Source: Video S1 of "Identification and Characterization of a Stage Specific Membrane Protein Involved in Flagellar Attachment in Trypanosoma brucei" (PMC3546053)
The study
The authors study FLA3, a membrane protein of Trypanosoma brucei, a single-celled parasite with one flagellum that normally runs attached along the cell body and ends in a free tip. They lower FLA3 by RNA interference, switched on with tetracycline, and examine growth, shape, the flagellum and movement.

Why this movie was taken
It shows live bloodstream-form cells of the FLA3 RNAi line after 18 h in tetracycline, so with the RNAi switched on. A companion movie shows the same line without tetracycline. This is a single phase contrast view in grey levels, with no fluorescent marker: cell bodies look dark with a bright halo, and flagella appear as thin dark lines. The printed scale bar is 15 µm. No clock is printed, and the frame interval and total duration are not stated. The dark clumped material at the bottom edge is not identified by the paper.

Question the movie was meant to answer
After FLA3 RNAi is switched on, what do the cells and their flagella look like, and how do they move?

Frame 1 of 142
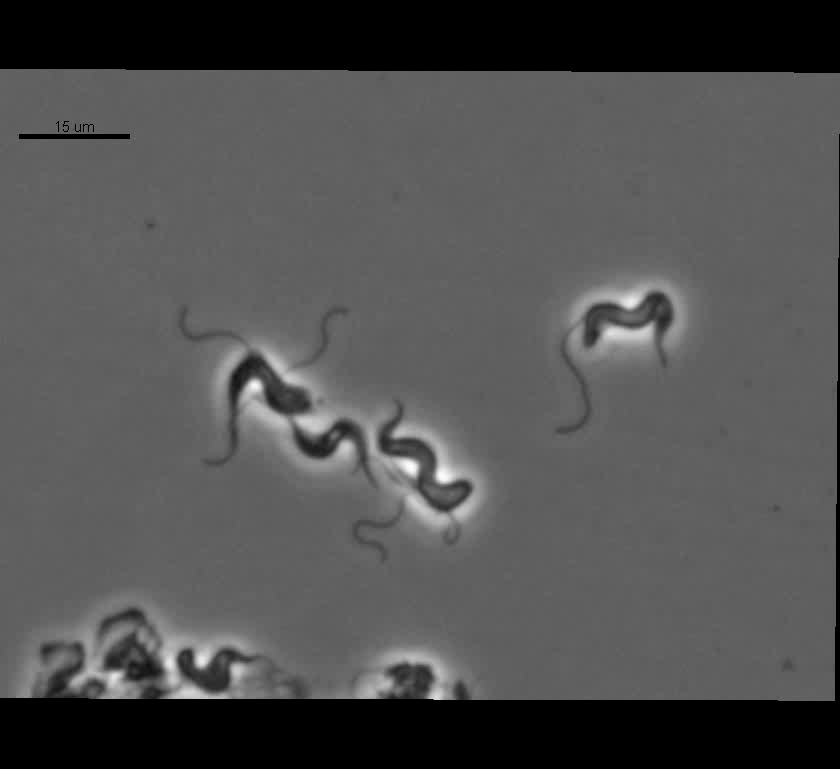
Each cell is a bloodstream-form *Trypanosoma brucei*, a slender body held in shape by a cortex of microtubules and driven by one flagellum. The flagellum normally emerges from a pocket near the blunt posterior end and runs forward along the body, bound by an adhesion zone, to a free tip beyond the tapered anterior. In other work, beats mostly start at that tip and travel toward the base; attachment passes their force to the body, which twists and swims tip first. FLA3 resembles proteins that link flagellar membrane to body membrane, so depleting it tests whether attachment in this life stage needs it.

After 18 h of RNAi, several cells already carry flagella that are not attached. The isolated cell has a long, slender flagellum that leaves the body near one end and hangs free for nearly 20 µm, far more than a normal free tip. The clustered cells also have long, curved flagella standing away from their bodies, two of them beside one cell, which may be preparing to divide, although the crowding makes ownership uncertain. The flagella have therefore been built to substantial length but not held down. Thin anterior extensions could be bare body or flagella still attached. The bodies remain elongated and wavy; one frame cannot show whether anything beats or swims.

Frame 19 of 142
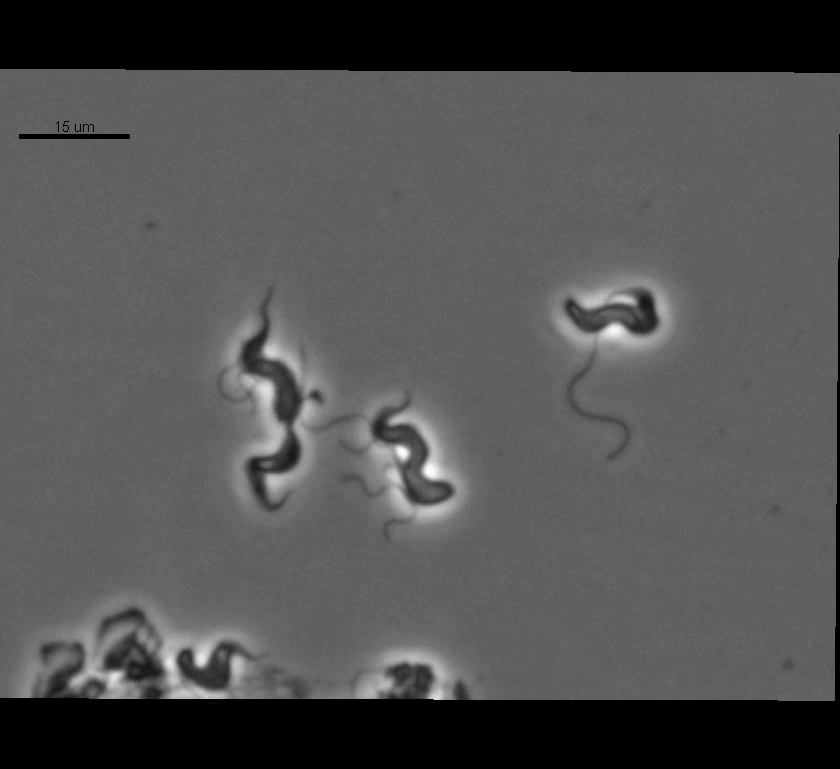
The detached flagella are beating, so losing attachment has not switched off their motor. On the isolated cell, the free flagellum keeps one end by the body while its bends change from a hook to nearly straight to a deep S. The body shifts only a few micrometres, so this beating produces little net travel, probably because its force reaches the body mainly at the base. Wave direction cannot be read from these frames.

The bodies also flex: this cell's thin anterior end swings outward, then folds back along the body, and the right-hand clustered cell arches before recovering its S shape. That movement suggests some flagellum is still attached there, perhaps an older one assembled before FLA3 fell, though tugging by free flagella could contribute.

The other two clustered cells pivot together about a persistent narrow junction next to the upper cell's blunt end. They are probably daughters still joined late in cytokinesis, a better reading than one cell preparing to divide; entanglement remains possible.

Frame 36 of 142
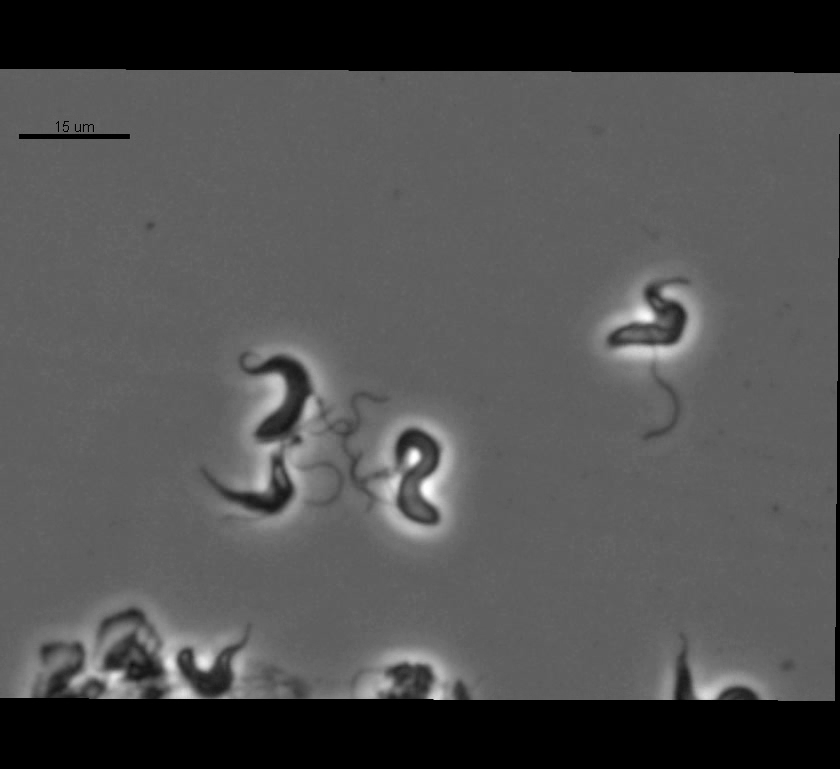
The joined cells are still pulling against each other without coming apart. They hinge about their junction, folding from a near-straight line into a sharp angle, with blunt ends meeting and tapered ends outward. *T. brucei* divides from anterior to posterior, and bloodstream-form daughters are typically last joined at or close to their posterior ends (PMC4159584), so this arrangement strengthens the late-cytokinesis reading. In procyclic cells, flagellar motility helps the final separation (PMC1579245); weak force transfer from detached flagella might delay it here, though this short interval cannot show a delay. A small dark knob juts on a short stalk from the upper daughter's flank near its blunt end, a few micrometres from the waist between the cells, and moves with that daughter.

A free flagellum sweeps from beyond the upper daughter's tapered end round to its other side, and several then cross between the pair and the neighbouring cell. That cell appears to carry more than one, perhaps from flagellar duplication before division, but the crossings obscure ownership.

The isolated cell folds and unfolds its anterior end while its flagellum keeps beating, yet its body moves only about 6 µm. Beating and flexing continue with little directed swimming. Another cell is entering at the bottom edge, its thin anterior end appearing ahead of its bent body, which suggests swimming more than drift.

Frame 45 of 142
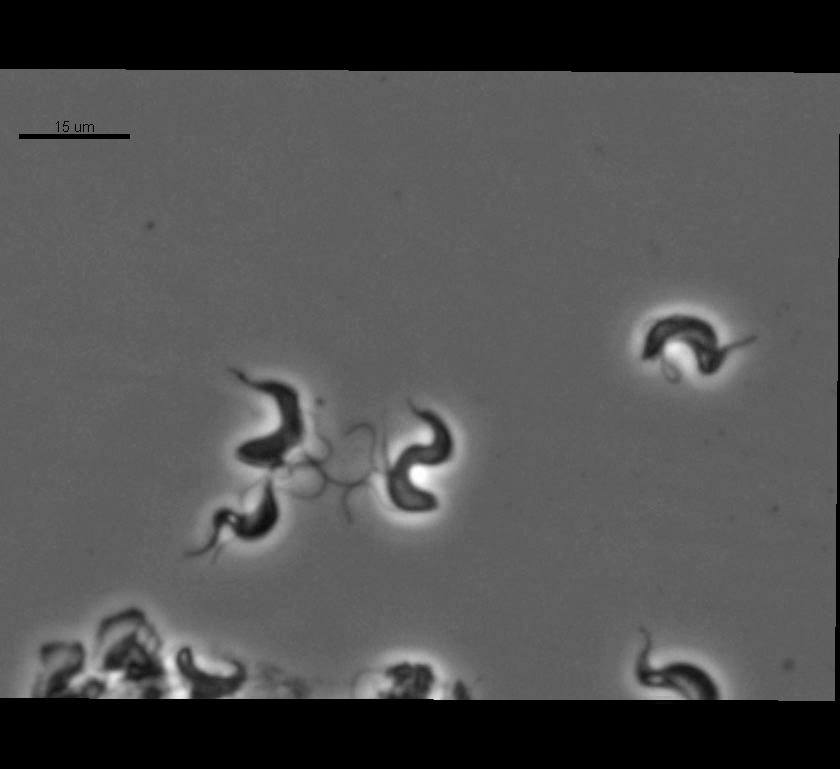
The detached flagella keep beating, but the cells still mostly bend in place. The isolated cell carries its flagellum from one side of the body to the other, then curls it beneath an arched body, while the anterior end folds and reopens. The body turns but moves only about 5 µm. Beating without lateral attachment is probably poorly converted into swimming, although in other work trypanosomes with attached flagella also tumble with little net travel (PMC4752354), so one cell's poor progress does not prove it.

The joined daughters stay connected. The lower one swings and changes bend repeatedly, whereas the upper holds its arch and mainly waves its thin anterior tip. Several free flagella fan out from beside their junction, where the blunt ends meet; this fits flagella emerging from posterior pockets and losing attachment beyond the exit.

The neighbouring cell uncoils its anterior end, which then points outward, clear of its free flagella. At least two free lines still reach its flank, so more than one detached flagellum is likely there, as I suspected. The crossing flagella rearrange continually without drawing the cells together, which argues against a tight tangle.

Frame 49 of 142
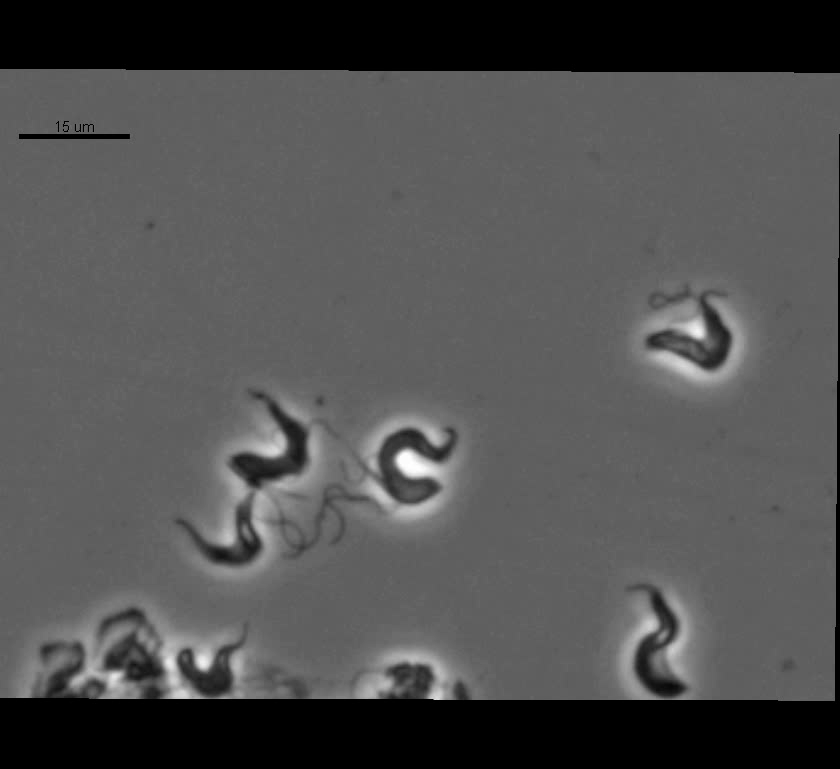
The cell at the lower edge is the first here to make directed progress: it advances about 5 µm, thin anterior end first, while straightening from a sharp bend into an S. The other cells and the clumped material show no matching shift, so drift is unlikely. No free flagellum shows beside this cell; it may still have attached flagellum to transmit force, though a detached one could be hidden.

The neighbouring cell again shows at least two detached flagella. Two lines reach its flank near the blunt end while its anterior tip curls separately on the far side. A cell preparing to divide fits, although crossings with the joined pair's flagella still leave ownership uncertain.

The isolated cell's flagellum swings from beneath the body to loop beyond its blunt end, then over toward the anterior, while the body folds into a V and shifts little. The lower daughter swings widely about the junction, which still holds.

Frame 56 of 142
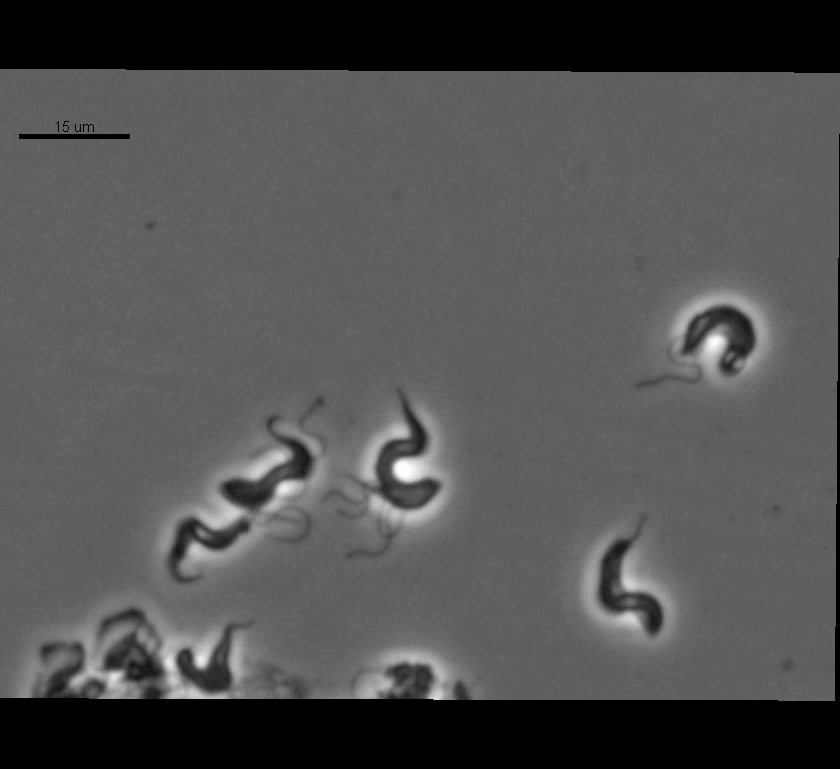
The cell with no visible free flagellum is now swimming. Its body moves on another 8–9 µm, thin end first, and its blunt end follows while bends change along the body. This strengthens the idea that some flagellum is still attached there and passes its force to the body.

The isolated cell, by contrast, turns over but travels only about 4 µm. Its anterior end swings right round and curls under, while the free flagellum sweeps across and trails from near the blunt end, as expected for one held mainly at its pocket.

The neighbouring cell's two detached flagella now separate from those of the pair, making its flagellar duplication more likely. Another flagellum loops beside the upper daughter's body and emerges at its far flank, so it is probably that daughter's own.

The daughters still pivot together. I should refine the junction: the lower one's narrow end meets the upper's flank, slightly ahead of its blunt tip.

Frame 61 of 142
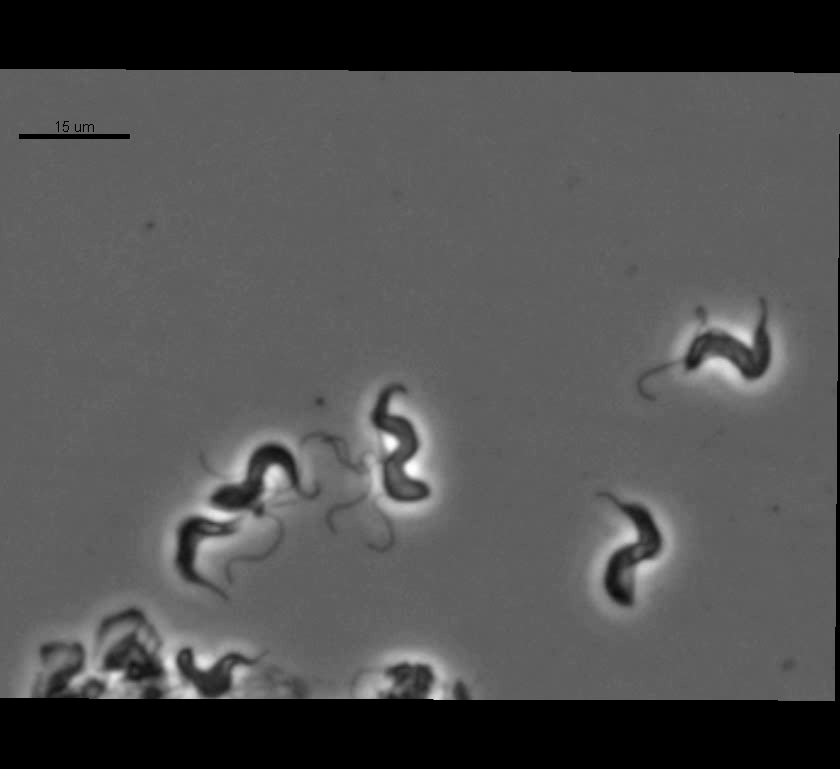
The neighbouring cell probably carries at least three detached flagella, so I should revise my count of two. Its flagella briefly cross those of the upper daughter, then separate, leaving three free lines that converge on its own flank. Three would exceed the usual pair before division and could mean that an earlier cytokinesis failed, as in other cells with defective flagellum attachment; nuclei are not visible to test this.

The joined daughters may be holding by less. As the lower one whips its anterior end round, its narrow end pulls away from a small dark knob that stays beside the upper daughter and seems to give rise to a free flagellum. It then swings back close, so a thin bridge probably remains and separation is not shown.

The swimmer advances another 4 µm, thin end first, opening into a C before bending again. The isolated cell unfolds its anterior end while its free flagellum beats, yet it barely travels.

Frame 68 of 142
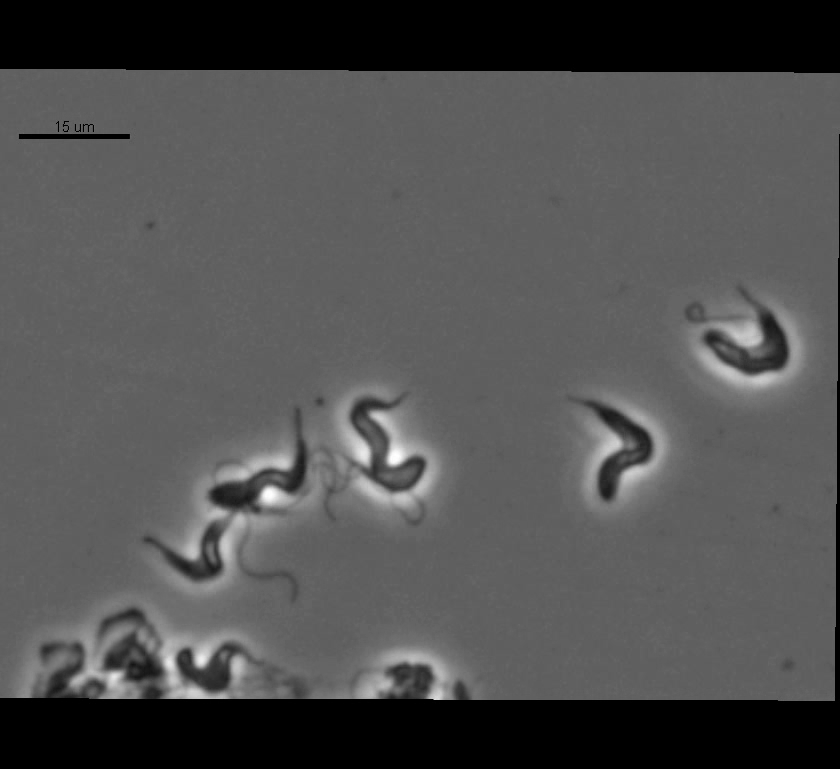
The swimmer now covers nearly 15 µm, its longest run so far, and still leads with its thin end. It folds into a V, opens to a C and returns to an S as it travels, so its bends do produce thrust. No free flagellum shows, which fits my guess that a good length stays attached, perhaps because RNAi has affected this cell less.

The isolated cell moves only about 3 µm in the same time. Its free flagellum curls into a tight ring near its end, and the ring persists as the body folds into a U. An unanchored axoneme may bend this sharply because no body stiffens it, though a second flagellum could also be present.

The lower daughter whips its anterior end through more than one cycle, but its narrow end keeps returning to the junction, supporting a surviving bridge. The upper daughter straightens its tapered end without travelling, and the neighbour's free flagella loop and recross while its body stays put.

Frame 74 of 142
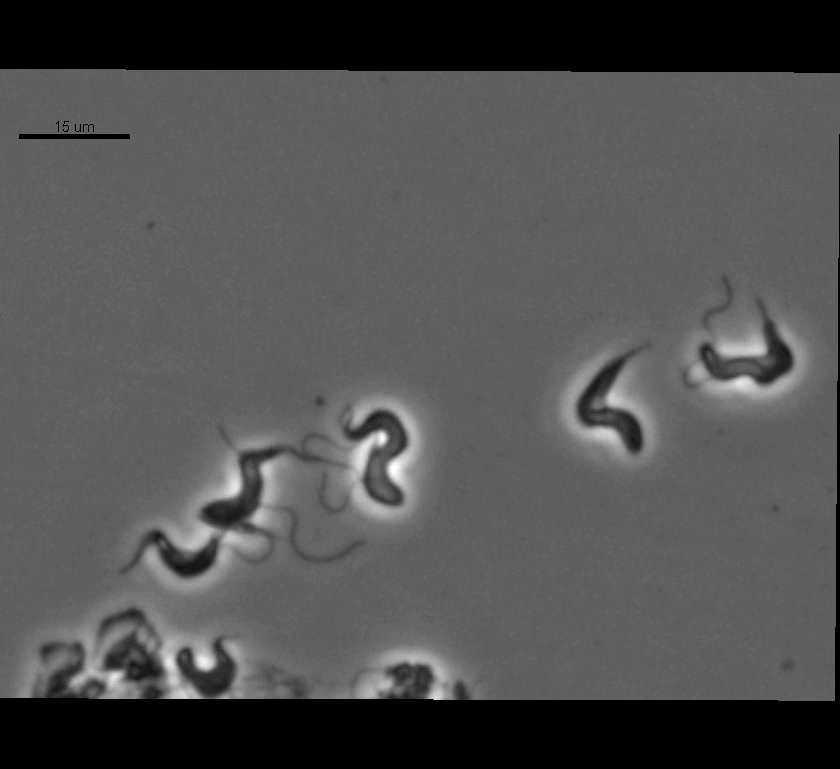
The swimmer is now turning as well as advancing: its body moves about 6–8 µm while its thin anterior end swings round to the other side and leads on a new heading. Large body bends that steer as well as propel fit force from flagellum still attached, although the attachment itself cannot be seen.

The isolated cell's tight ring opens into a travelling-looking wave, so it was a passing bend, not a fixed coil. Its flagellum now extends from beside the blunt end, as expected for anchorage at the pocket. A small loop also appears below that end; it could be a second flagellum or the hidden part of the same one. The body barely travels.

The lower daughter completes another bending cycle without breaking free. Flagella from the pair and the neighbour cross, then separate, again suggesting contact, not a firm tangle. Three free lengths lie around the pair, so one daughter may carry an extra flagellum, though one could be seen twice behind the body.

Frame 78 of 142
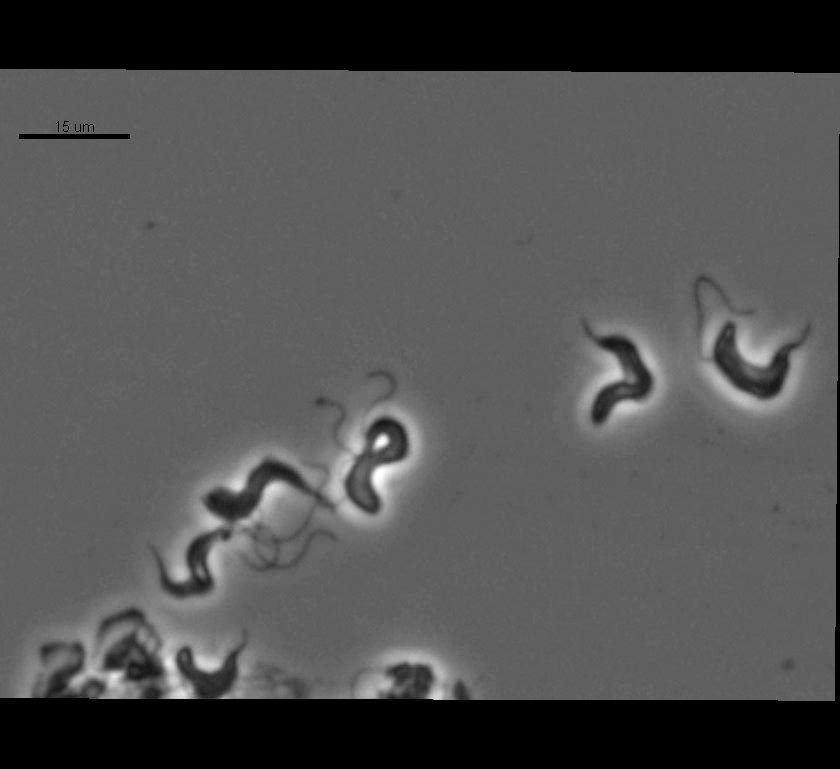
Beating without attachment still leaves the isolated cell almost in place. Its small loop joins the longer free length as the bends pass along, and one continuous flagellum of roughly 20 µm now rises from beside the blunt end. That makes my suggested second free flagellum unlikely. The swimmer advances only about 4 µm as its anterior end swings to the opposite side, so this stretch is mostly a turn.

The lower daughter whips its anterior end down and back. As it does, a free flagellum emerges by its narrow posterior end, suggesting that each daughter has its own. The dark knob now lies at this end, with a thin gap beside the upper daughter. Earlier it stood out from the upper daughter, away from the lower one's narrow end, so it probably belongs to the upper daughter or to the junction itself; separation is still not shown.

The neighbour curls its anterior end into a ring against its body. A thin strand keeps linking its flank to the upper daughter's tapered tip while both move, so I should soften my earlier reading: flagella may be snagged there, though passing overlap remains possible.

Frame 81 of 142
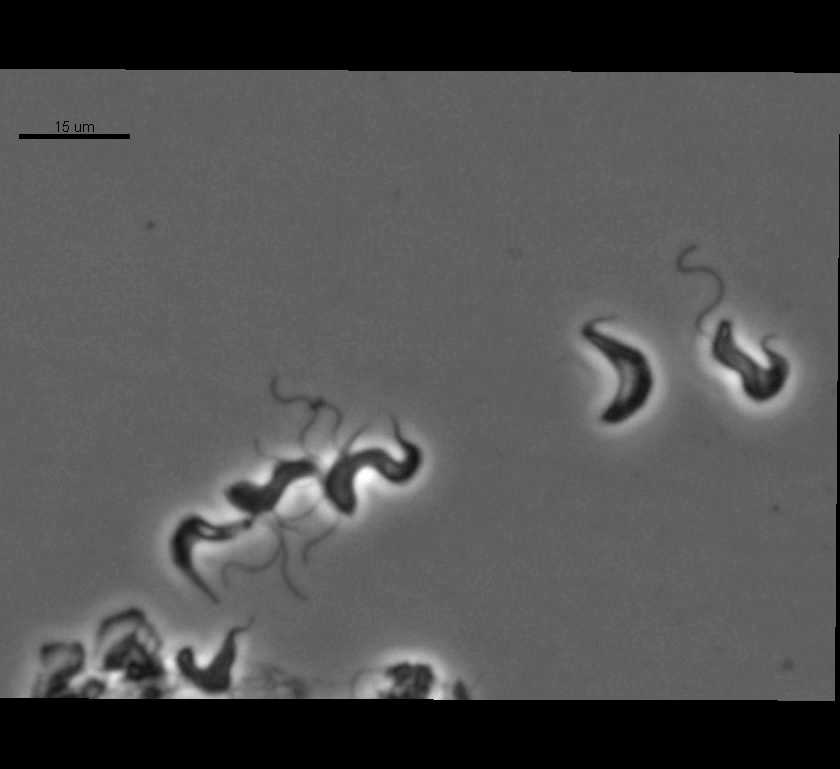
The neighbouring cell and the upper daughter now come together, which keeps open my suspicion that their flagella are snagged. The upper daughter shortens into a tighter S and the neighbour uncoils, and both bodies move about 3–4 µm toward each other, until the daughter's tapered end lies almost against the neighbour's flank. Their own bending could bring them into contact without any pull between flagella. Two free flagella cross above them at a small dark speck, but that speck has kept the same place since the first frame, so it is a loose particle that the flagella pass over, not a point where they stick.

The lower daughter swings its anterior end from one side to the other. Its narrow end draws away from the knob, then lines up with it again and follows the upper daughter's shift, as a surviving bridge would allow. Free flagella fan out beside the junction and keep beating.

The isolated cell's free flagellum opens from a loop into an S wave while its body barely travels. The swimmer opens into a C and flicks its anterior tip, but also pauses its progress.

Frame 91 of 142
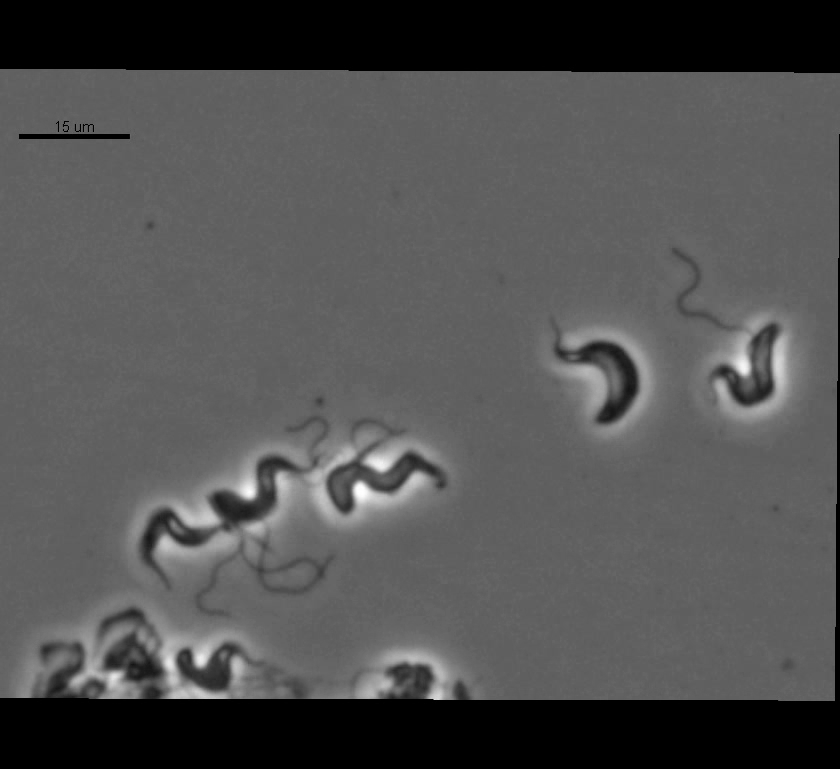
The upper daughter and the neighbouring cell are pulling apart again, so any snag between their flagella is loose. They stay pressed together while their flagella cross, then the daughter's tapered end draws back a few micrometres, leaving only faint strands in the gap.

The lower daughter whips its anterior end through about two full down-and-up cycles, rhythmic bending that fits an active flagellum still attached there. The junction survives this repeated pulling. Several free flagella spread from beside it and keep beating.

The swimmer holds a C and moves only about 2 µm while its thin anterior end extends and then hooks. Its propulsion is therefore intermittent, even with no detached flagellum visible. The isolated cell's flagellum keeps forming S waves from near the blunt end, and its anterior end swings to the other side, again with almost no travel.

